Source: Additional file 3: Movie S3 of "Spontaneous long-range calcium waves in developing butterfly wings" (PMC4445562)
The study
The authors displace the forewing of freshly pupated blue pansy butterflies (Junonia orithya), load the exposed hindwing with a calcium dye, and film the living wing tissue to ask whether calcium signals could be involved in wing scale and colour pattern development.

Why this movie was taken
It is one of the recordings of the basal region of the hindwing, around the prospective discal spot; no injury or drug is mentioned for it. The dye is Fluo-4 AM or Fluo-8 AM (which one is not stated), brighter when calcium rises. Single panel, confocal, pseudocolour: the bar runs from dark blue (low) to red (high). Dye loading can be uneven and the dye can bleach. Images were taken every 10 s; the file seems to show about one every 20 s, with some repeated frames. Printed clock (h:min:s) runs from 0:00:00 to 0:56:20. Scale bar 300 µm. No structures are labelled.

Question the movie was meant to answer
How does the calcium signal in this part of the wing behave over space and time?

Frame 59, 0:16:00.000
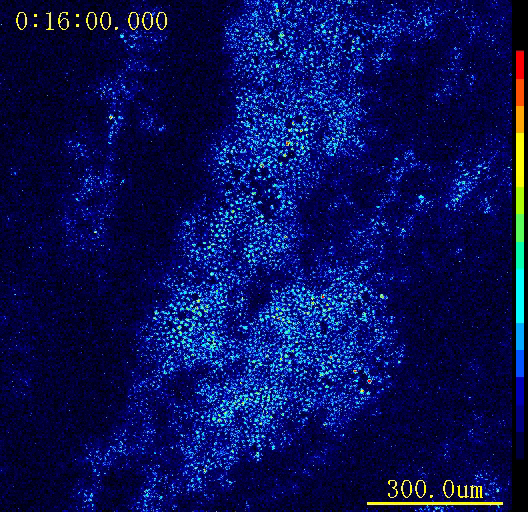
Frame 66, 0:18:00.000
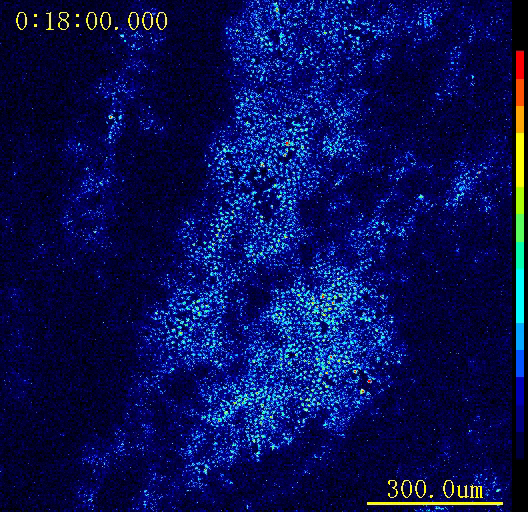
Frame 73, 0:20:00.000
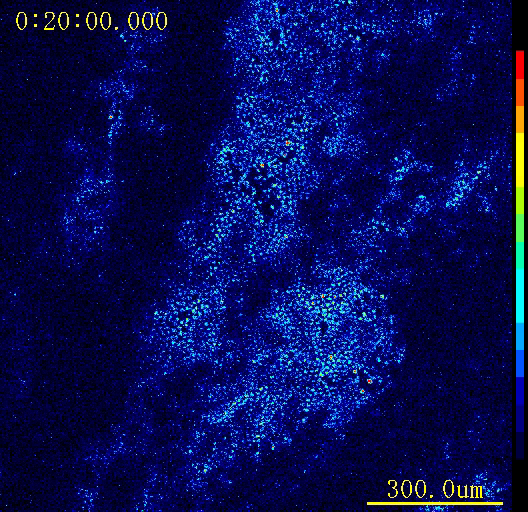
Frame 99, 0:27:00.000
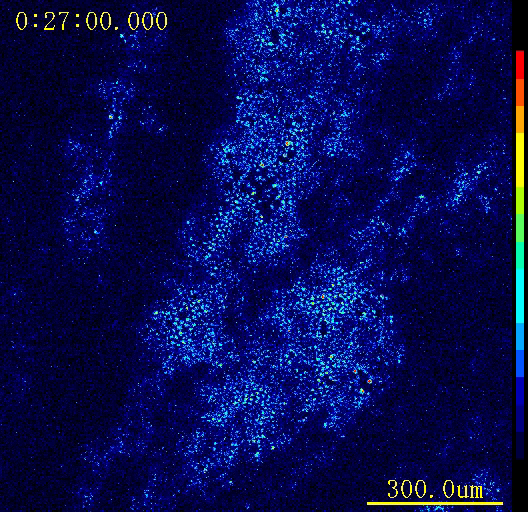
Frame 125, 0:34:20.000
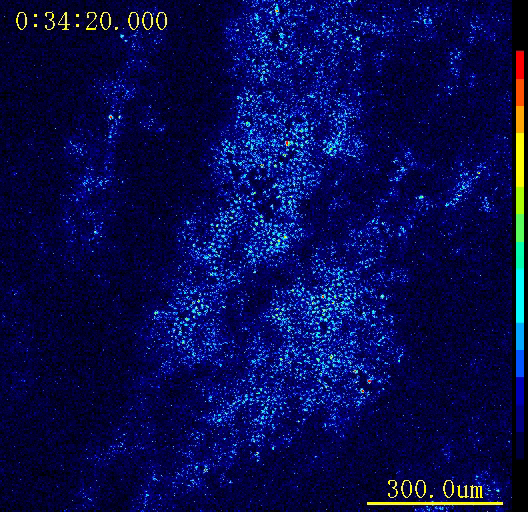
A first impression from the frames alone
Calcium rounds keep a lead order, but the entry point migrates between the flank patch and tissue beyond the lowest patch. Seen: in every round the flank patch rises before the upper part of the large patch (e.g. flank and lowest patches at 16:00, large patch at 17:20; the same at 32:00 then 33:20, and 36:20 then 38:00). From about 21:00 to 38:00 activity entered from beyond the lowest patch, while earlier and later rounds began in the flank patch. Inference: this does not fit one fixed pacemaker cell group. It fits an excitable sheet in which whichever nearby cells recover first start the next round, or several competing pacemakers. Unstimulated, directional recurrence in a wing before scales form is not explained by the background.

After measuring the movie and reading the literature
Calcium rounds enter from changing places
In one young butterfly wing the calcium rounds entered the lower tissue from different places but always reached the left side before the upper right part, and twice late in the film a wave appeared to circle a dark patch and re-enter from above.

The calcium rounds in this wing are real. The field does not drift, duplicates were removed, and fronts cross the tissue in clear sequence.

The first half of the reader's observation holds. The flank rose before the upper large patch in 11 of 11 rounds, 9 of them by automated timing alone. The second half holds only in part. Lower-left tissue led the flank in 3 of 11 rounds (4-6), the flank led it in 4, and 4 were tied or unclear. So entry does change, and one fixed source is unlikely. But the tidy sequence of flank, then lower-left, then flank fails: outside the 21-38 minute stretch, a start in the flank is clear in only 2 of 7 rounds. Round 1 appeared first in the lower band, and rounds 9 and 10 came down from it.

Those two rounds suggest something the reader missed. Between about 39.7 and 49 minutes a wave seems to circle a dark patch counter-clockwise, in about 2.8 turns of 3.0-3.4 minutes. The decisive place is the junction where a circling wave must re-enter the flank. Of 6 arrivals, 2 crossed without a gap, 3 were followed only after 1.6-2.7 minutes, and the last failed. The spiral phase map favours re-entry. Against it, winding is patchy close to the patch, a surrogate test reached about the 1% level but its maximum exceeded the data, and the same winding measure gave a false lead in another movie. Intervals had also shortened before the first return. With 20 s sampling, a flank focus firing by chance twice cannot be excluded.

Cause is untested. Larger responses follow longer pauses (within-region r = 0.37, n = 96), as recovery would predict, but regions share waves. Nothing shows that the earliest recovered cells start a round, that the patch pins the wave, or that edge entries are sources rather than waves crossing undyed tissue. No more tests could be run.

The source paper already names the spiral in this movie, reports spiral or vortex movement in 4 of 61 animals, and draws it as two waves meeting. Fig. 1i-l and the text give no onset order, entry switching, or count and end of turns. Drosophila discs show rhythmic waves whose origins vary between discs. Comparable circulation was absent from the two other long movies tested; entry switching was not tested there.

Verdict: a finer description, in one animal, of behaviour the authors had named. Changing entry is secure; re-entry is likely but not proved.

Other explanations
1. Several sources and no re-entry, about 0.3: a flank focus could happen to fire within one 20 s frame of the arriving wave, twice. For: 3 of 6 arrivals have gaps of 1.6-2.7 min, 1 fails, and rounds 1-8 and 11 need no re-entry. Against: 2 of 6 gap-free crossings, with the montage showing the front pass from lower band to flank, and a spiral phase map.

2. Nearest recovered cells start each round (the reader's version): untested as such. The pause-response relation is compatible, but no measurement shows the entry site is the earliest recovered. About 0.1.

3. One fixed outside source: about 0.05. Against: lower-left/flank order reverses (3 versus 4 of 11), and round 11 starts inside the field.

4. A preferred direction of conduction gives the constant lead order whatever the source: compatible with 11 of 11 and not separable from the best reading here.

5. Artefact: under 0.03 for the fronts. For the winding measure alone, artefact is a real risk, as S2 showed.

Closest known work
Nearest: PMC4445562 (source, opened). Same: a spiral in this very movie, wandering waves, unclear origins. Left as new: the round-by-round order, the lower-left/flank reversals, and the timing of the returns and their end.

PMC5317010 (passages opened): Drosophila wing disc, rhythmic waves with preferred start regions, origins varying between discs, a refractory model. Differs: stimulated by fly extract; often the same start place within a disc; no spiral in passages returned.

PMC8601605 (passages opened): initiator and standby cells in a disc model; no spiral in passages returned.

PMC4980486 (keyword search: no match for spiral, rotation, refractory, pacemaker). PMC11856899 (passages opened; cites the 2015 waves, no spiral).

Cardiac spiral papers were seen as abstracts only. Searches for spirals in other non-excitable tissue brought nothing closer, which is weak evidence of absence.

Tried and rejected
Single outside source: order reverses. Continuous circulation from 28 to 49 min, as the stripes first suggested: rejected, gaps in 3 arrivals before 39 min. 'Circulation quickens the rhythm': dropped, intervals were already 2.7-3.6 min from round 7 to 8. Winding run length as proof of a rotor: dropped as non-specific, since S2 gave 10.1 min and S1 6.5 min without rotation in kymographs. S8 as control: unusable. Automated onsets picked wrong or unstable events in parts of rounds 4, 5, 8, 9, 10, and steepest-rise onsets in parts of rounds 1, 2, 5.

